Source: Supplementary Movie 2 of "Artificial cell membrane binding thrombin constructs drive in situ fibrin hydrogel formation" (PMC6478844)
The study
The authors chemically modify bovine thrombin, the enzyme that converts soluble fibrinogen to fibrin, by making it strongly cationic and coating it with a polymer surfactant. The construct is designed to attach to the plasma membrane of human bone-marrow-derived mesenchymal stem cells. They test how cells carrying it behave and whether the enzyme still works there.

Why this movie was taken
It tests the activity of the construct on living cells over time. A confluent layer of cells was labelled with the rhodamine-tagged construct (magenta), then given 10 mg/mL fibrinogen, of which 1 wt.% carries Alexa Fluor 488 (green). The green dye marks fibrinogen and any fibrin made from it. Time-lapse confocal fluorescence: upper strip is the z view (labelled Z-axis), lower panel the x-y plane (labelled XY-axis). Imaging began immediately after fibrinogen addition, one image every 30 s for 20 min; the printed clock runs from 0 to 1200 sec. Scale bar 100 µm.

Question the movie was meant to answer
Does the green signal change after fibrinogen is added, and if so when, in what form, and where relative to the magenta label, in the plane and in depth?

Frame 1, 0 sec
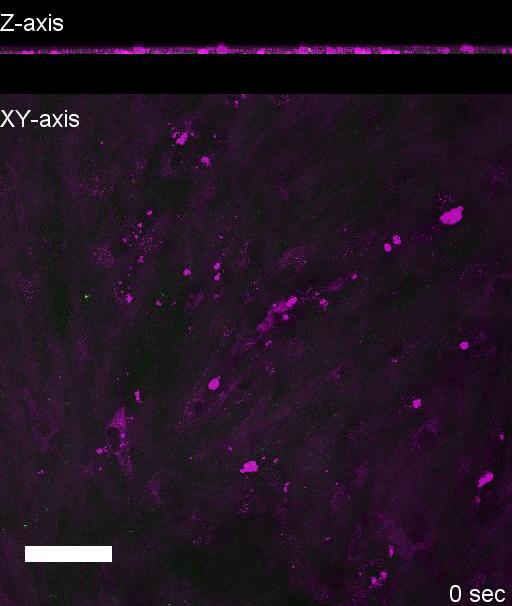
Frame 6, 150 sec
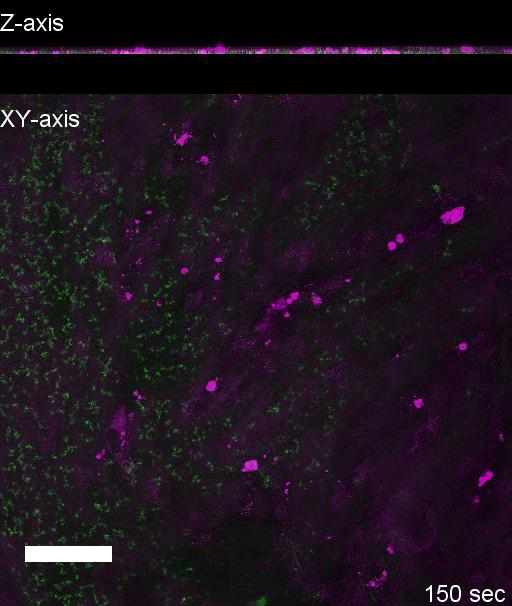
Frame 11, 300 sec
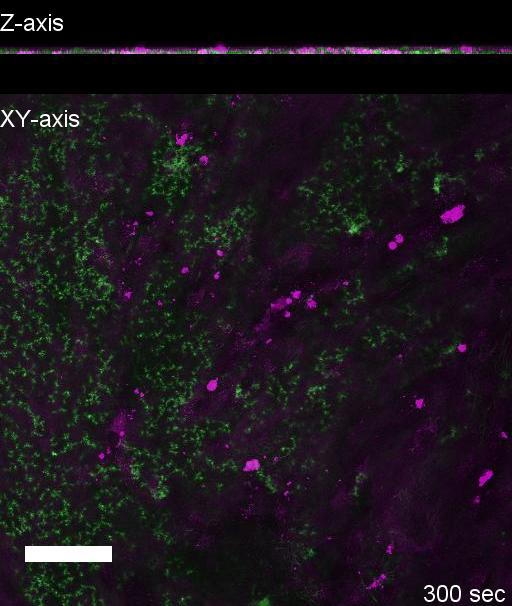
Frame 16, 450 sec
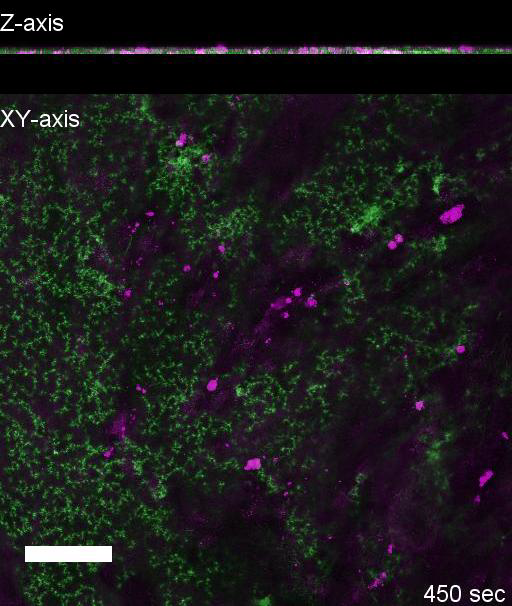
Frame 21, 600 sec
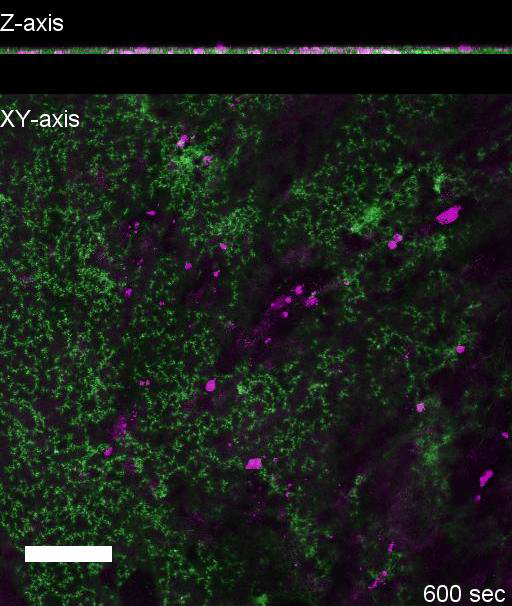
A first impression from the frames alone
New fibrin gathers toward local foci within minutes of forming. A compact focus appears by 240 to 300 sec and becomes an elongated deposit by about 390 to 450 sec. Earlier tracking in these notes found nearly all neighbouring clusters shifting inward by about 3 µm, and the patch beside the clump also converges. Growth alone should not move existing clusters toward a centre. Mesenchymal stem cells are known to displace fibrin. The inference is that cells engage and pull fibrin while it is still polymerising, so dense deposits mark traction sites rather than enzyme hot spots.

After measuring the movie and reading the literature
Newly formed fibrin gathers inward at scattered spots
In one movie of stem cells carrying a clotting enzyme, newly formed fibrin slid a few micrometres toward at least five separate spots and then nearly stopped there; the cells may be pulling it, but nothing in the paper tests what supplies the force.

No experiment in this paper tests what moves the fibrin: there is one movie, and no fixed, inhibited or cell-free time-lapse. What follows separates what is seen from what is guessed.

Seen. Green fibrin clusters appear on a confluent stem-cell layer carrying membrane-bound thrombin. At both places the first reader named (2 of 2), existing clusters slide inward from several sides. Over frames 9-18 (240-510 s), rings 29-40 µm out move in by 5-6 µm and shrink to 0.63-0.77 of their area. Growth without motion gives about 0.1 µm or less and drift is negligible. The motion nearly stops at F1 by frame 20 and at F2 by about frame 26, although fibrin elsewhere keeps shifting.

Other sites exist. Eight divergence minima, seven separate sites, exceed random centres at short range, but most were chosen by the same measurement. In a split-half test five sites, F1 and F2 included, repeat in both directions; two do not. Away from F1 the inflow is often one-sided.

Inferred. Cells pulling on soft new fibrin is the likeliest cause. These cells are known to displace preformed fibrin by microns through actomyosin (PMC2711623), and platelets compact fibrin within minutes (PMC5668372). One site lies on or beside a granular cell in the phase image of the same field; the other has no obvious cell body. Clumps beside the foci moved under 2 µm and not consistently inward, which weighs against whole-cell retraction, if weakly. Half-times cluster in frames 12-14 whatever the local onset (n = 8), so arrest by local stiffening is not supported, and a field-wide or passive event remains possible, as does sinking through the focal plane.

The claim that dense deposits mark traction sites rather than enzyme hot spots fares poorly as a rule. Only 6 of 16 bright foci have a sink within 20 px. At F1 compaction gives about twofold while displayed brightness rises more than sixfold; at F2 compaction plus ordinary growth suffices. Starting magenta does not predict sinks, but label is not activity.

The source paper reports nucleation and growth only in the passages read. Figs. 1, 3, 4 and Supplementary Figs. 9 and 11 show no motion. What is left as new is timing and setting: gathering within minutes of fibrinogen addition, on cells making their own fibrin. Fixed and blebbistatin-treated labelled cells with actin marked would decide.

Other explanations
1. Passive tension or shrinkage in polymerising fibrin, or a field-wide mechanical event: about 20%. For: near-synchronous timing, self-limiting. Against: large early-gelling areas do not converge. Needs fixed or cell-free gels; literature not searched (38 refused).
2. Thrombin-receptor driven cell retraction carrying fibrin: a variant of cell force, inside the 60%. Against whole-cell retraction: clump 42 µm from F1 moved inward 0.5 µm, the two nearest F2 +0.8 and -1.8 µm, frames 9-18; clumps may be debris. Against my reading: magenta texture does move inward at both foci (0.9-2.1 µm in most bins), but green leaks into it (R/G slope about 0.45).
3. Network sinking or tilting through the section: about 12%. Tracks from opposite sides at F1 and F2 make it less likely there; the more one-sided sites are more exposed. Z strip not used.
4. Biased growth, drift, codec or tracking bias: about 3% for F1 and F2, higher for the two unconfirmed sites. Part of F1's lengthening is new signal in place.
5. Ordinary cell motion: Movie 1 cells move a median of about 0.7 and 90th percentile 2.7 µm per 10 min without fibrinogen; different culture and microscope.

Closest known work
PMC2711623 (opened), nearest: hMSCs on preformed fibrin displace beads by microns, up to 450 µm away, released by actomyosin drugs. Same cells, material and size of motion. Different: preformed gel, drug-induced relaxation, not gathering while fibrin forms.
PMC5668372 (opened): platelets compact fibrin by actomyosin after about 5 min lag; blebbistatin and abciximab reduce it; starting platelet speed 0.014 µm/s (0.8 µm/min; here peak about 2 µm/min). Different: platelets, whole clot.
PMC7552779 (opened): corneal fibroblasts compact labelled fibrin, hours to days after polymerisation.
PMC7926394, PMC6946139, PMC10449797: search results only, not opened.
Left as new: inward motion within 4-9 min of adding fibrinogen, on hMSCs that make the fibrin at their own membrane. Not found in ten searches, a limited search.

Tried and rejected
Eight sinks all equally secure: cut to 5 sites by split-half test. Convergence stopped by local stiffening: no support, rho = 0.18. Dense foci generally mark sinks: 6 of 16. Magenta texture as cell-motion readout: leakage. Clump tracking: weak, several tracks jump. Magenta predicting sinks: none. Ninth sink: beside scale bar. Motion before frame 8: fibrin too sparse. Movie 1 as control: different culture, 10 min steps. Literature on fibrin prestress and cell-surface transport: searches refused.

